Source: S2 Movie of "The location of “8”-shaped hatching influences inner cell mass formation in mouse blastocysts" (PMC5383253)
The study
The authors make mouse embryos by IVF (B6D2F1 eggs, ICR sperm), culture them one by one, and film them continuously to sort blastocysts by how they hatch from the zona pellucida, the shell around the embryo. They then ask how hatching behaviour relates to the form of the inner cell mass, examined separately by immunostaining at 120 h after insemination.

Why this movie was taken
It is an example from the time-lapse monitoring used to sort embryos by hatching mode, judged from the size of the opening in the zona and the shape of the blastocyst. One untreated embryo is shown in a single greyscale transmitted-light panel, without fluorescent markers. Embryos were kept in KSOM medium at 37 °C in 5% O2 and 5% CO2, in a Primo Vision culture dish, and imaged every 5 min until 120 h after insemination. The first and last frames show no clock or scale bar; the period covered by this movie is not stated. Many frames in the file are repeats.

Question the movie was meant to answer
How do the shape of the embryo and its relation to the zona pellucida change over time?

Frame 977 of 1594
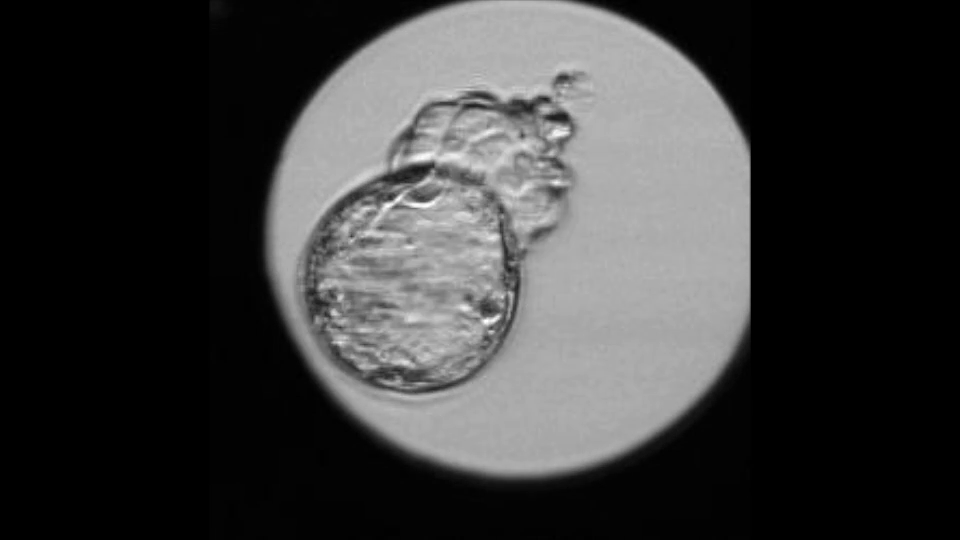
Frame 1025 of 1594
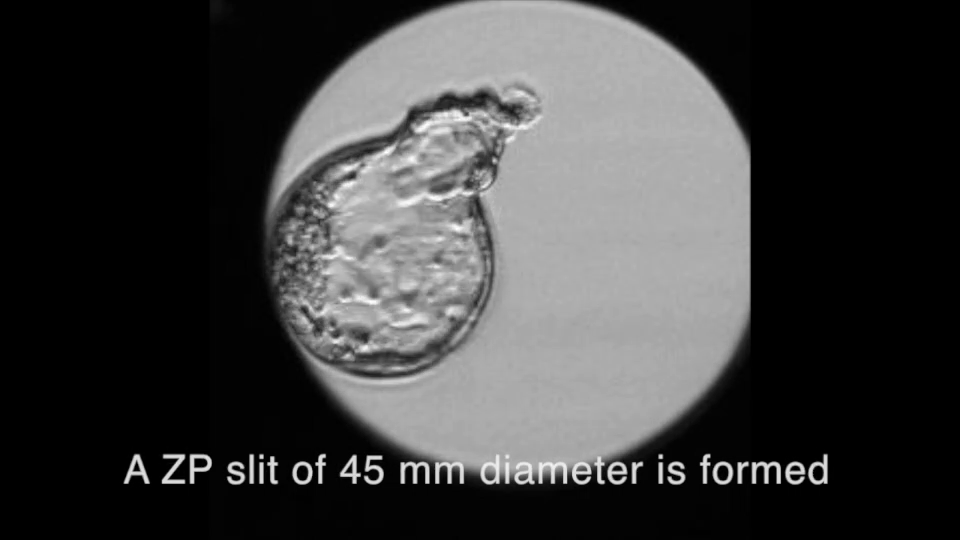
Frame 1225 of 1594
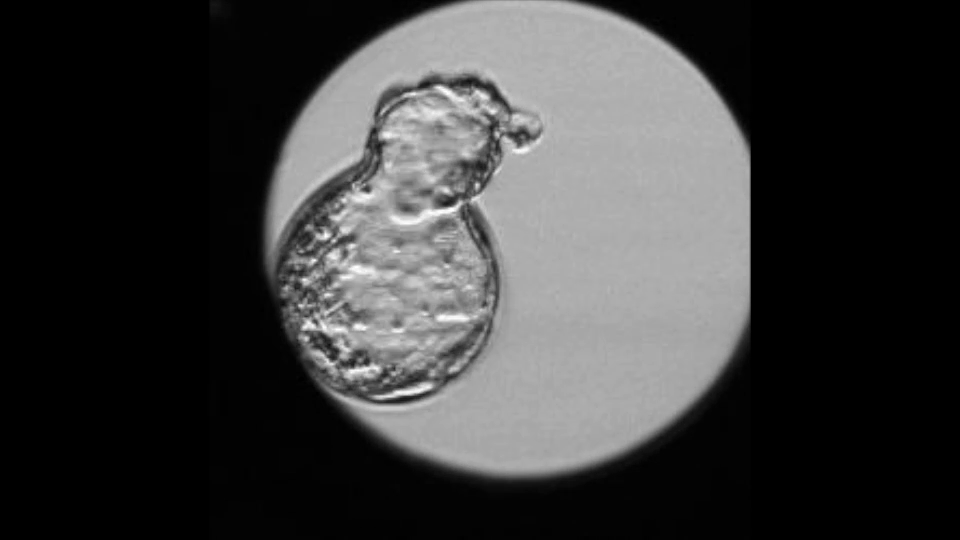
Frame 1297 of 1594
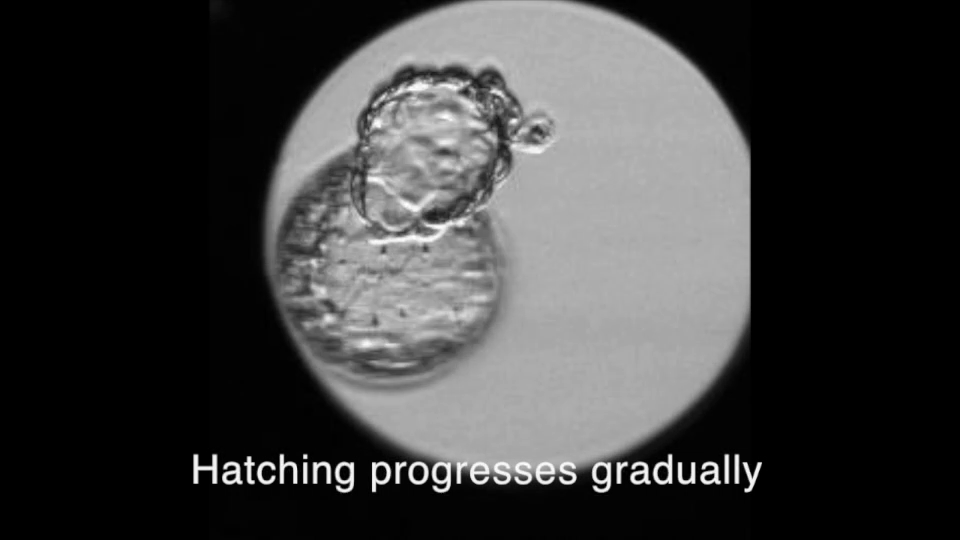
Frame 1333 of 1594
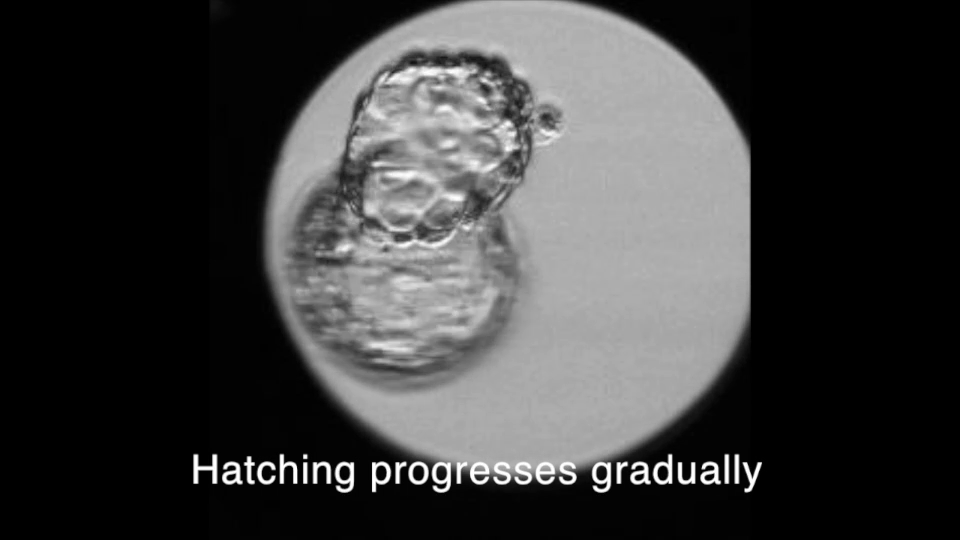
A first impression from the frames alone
The exit and the granular cap come to lie closer together. Early on, the breach lies nearly opposite the cap (345, 777). After the slit opens, the cap lies to the side of the exit (1025), and granular material reaches close to the base of the neck (1183, 1225). The slit may lengthen toward the cap, the cap may be drawn along the wall as trophectoderm moves out, or the embryo may simply tilt. The study asks how hatching relates to inner cell mass form, so tension pulling or spreading the cap would be a direct physical link. The change in apparent angle is seen; cap identity and true movement are not established.

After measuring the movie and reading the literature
Exit and dark cap look closer after slit
In one hatching mouse embryo the dark cell cap looks much closer to the exit after the shell slit opens; the widening slit explains part of this, but an abrupt change of view at the same moment prevents saying whether the cap itself was pulled.

A mouse blastocyst leaves its shell through a breach whose position relative to the inner cell mass (ICM) is thought to affect that mass. The first reader saw the breach begin nearly opposite a dark granular cap and end beside it, and asked whether the cap is pulled.

What could not be tested comes first. The movie is one unlabelled focal plane of one embryo, so true 3D angle, cap identity and direction of slit growth are unknown.

The apparent approach is real in the pixels, in 1 of 1 embryo. From exit middle to the cap's near edge, the gap is about 122 degrees at 901-955, 72 at 1012-1024 and about 46-56 from 1147. Granular texture then comes close to the neck.

Slit width explains part. Outside tissue widens from about 32 to 50 degrees; growth toward the cap from a fixed far lip would shift the middle by about 25 degrees. But the measurement made to test this counted partly against it: the far-edge gap also falls, from 139 to 97 and then to about 80. Pre-slit edges are those of a bleb broader than the breach, so that fall is overestimated by an unknown amount.

Viewing geometry is the second contributor. Until 1009 the outgrowth overlaps an unbroken shell outline. One sampled step later the neck is sharp in profile, an internal dark spot has gone, and the image difference is the largest of the stretch. The embryo rolled or focus changed; I cannot say which. It does not obviously explain the further fall after 1012.

The index is also not steady: it rose by about 40 degrees between 403 and 955 with only a small breach, and the cap edge goes up and down after the slit. A simple turn at 391-400 moved bleb and cap in the same direction, by about 55 and 40 degrees, so in-plane rotation alone is not the answer, and errors of 15 degrees are plausible.

Pulling or spreading of the cap therefore stays possible but unproven. The late granular field seems wider than the 71 um mean ICM of U-shaped embryos, so trophectoderm may contribute.

S1 starts with its exit by the cap and S3 is a fixed stack, so neither tests the change.

The paper defines U-shaped hatching by slit enlargement, suspects ICM stretching in "8"-shaped hatching near the ICM, and shows one stained U-shaped embryo with a flank ICM. All nine figures were opened; none plots this angle over time. The nearest other work measured the angle after turning each blastocyst into focus.

Verdict: a visible change in one embryo, partly slit width, with the rest unresolved between viewing geometry and real approach.

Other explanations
1. Cap drawn along the wall or spread toward the exit. About 22%. For: the far-edge gap falls 139 to 97 to about 80, and the near-edge gap continues from 46 to 18-29 after the step. Against: the cap-edge trend is not monotonic (132, 132, 114, 126, 122), the lips themselves turn (far lip 35 to 44), and the index drifted by about 40 deg before the slit. The granular field spans at least about 100 deg (about 100 um, if the caption's "45 mm" means 45 um; inference), wider than the paper's mean U-shaped ICM of 71.2 um, so trophectoderm or tilt may contribute.

2. Tilt or refocus alone, constant 3D angle. About 15%. For: the 1009-1012 step. Against: real widening of the outgrowth, and rim-sharp features before and after.

3. In-plane rotation alone. About 1%. At 391-400 bleb (about 55-58 deg) and cap (about 40 deg) turned in the same direction, so a turn is detectable; the 15-18 deg mismatch is also an estimate of error (eye readings).

4. Early cap not ICM. About 2%.

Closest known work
Nearest opened: PMC7015891 (passages around keywords). It measures the angle between hatching site and ICM midpoint in mouse blastocysts, turning each with a pipette so both are in focus. Same relation, with the tilt control missing here; the passages read do not follow one embryo's angle through slit enlargement.

PMC5383253 (source, opened): static Near/Far scoring and the ICM-stretching idea.

PMC4682972 (opened, Methods, Results, start of Discussion): same U-shape criterion (>25 um); scattered or split ICMs near small openings. No exit-to-cap tracking in the parts read.

PMC5760060, PMC5911372 and PMC3606362 were seen only as search summaries.

Left as new: one embryo's apparent angle changing during slit opening, cause unresolved.

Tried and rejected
- Hough zona fit: caught the well edge, discarded.
- First automatic exit-edge detector: caught halos.
- Revised detector: failed at 346-390, and at 1.15 radii it included neck and halo, with post-slit widths of 63-68 deg against 50-58 at 1.22. The 1.15 ring shows the same fall (middle gap 122 to 64 to 43-62).
- Texture and far cap limits ran to the search bounds, not used for width.
- S1 frame 391 fit failed.
- Real time per frame was not recovered.
- My first claim, that the far lip stayed in the pre-slit range, was narrowed after a check.

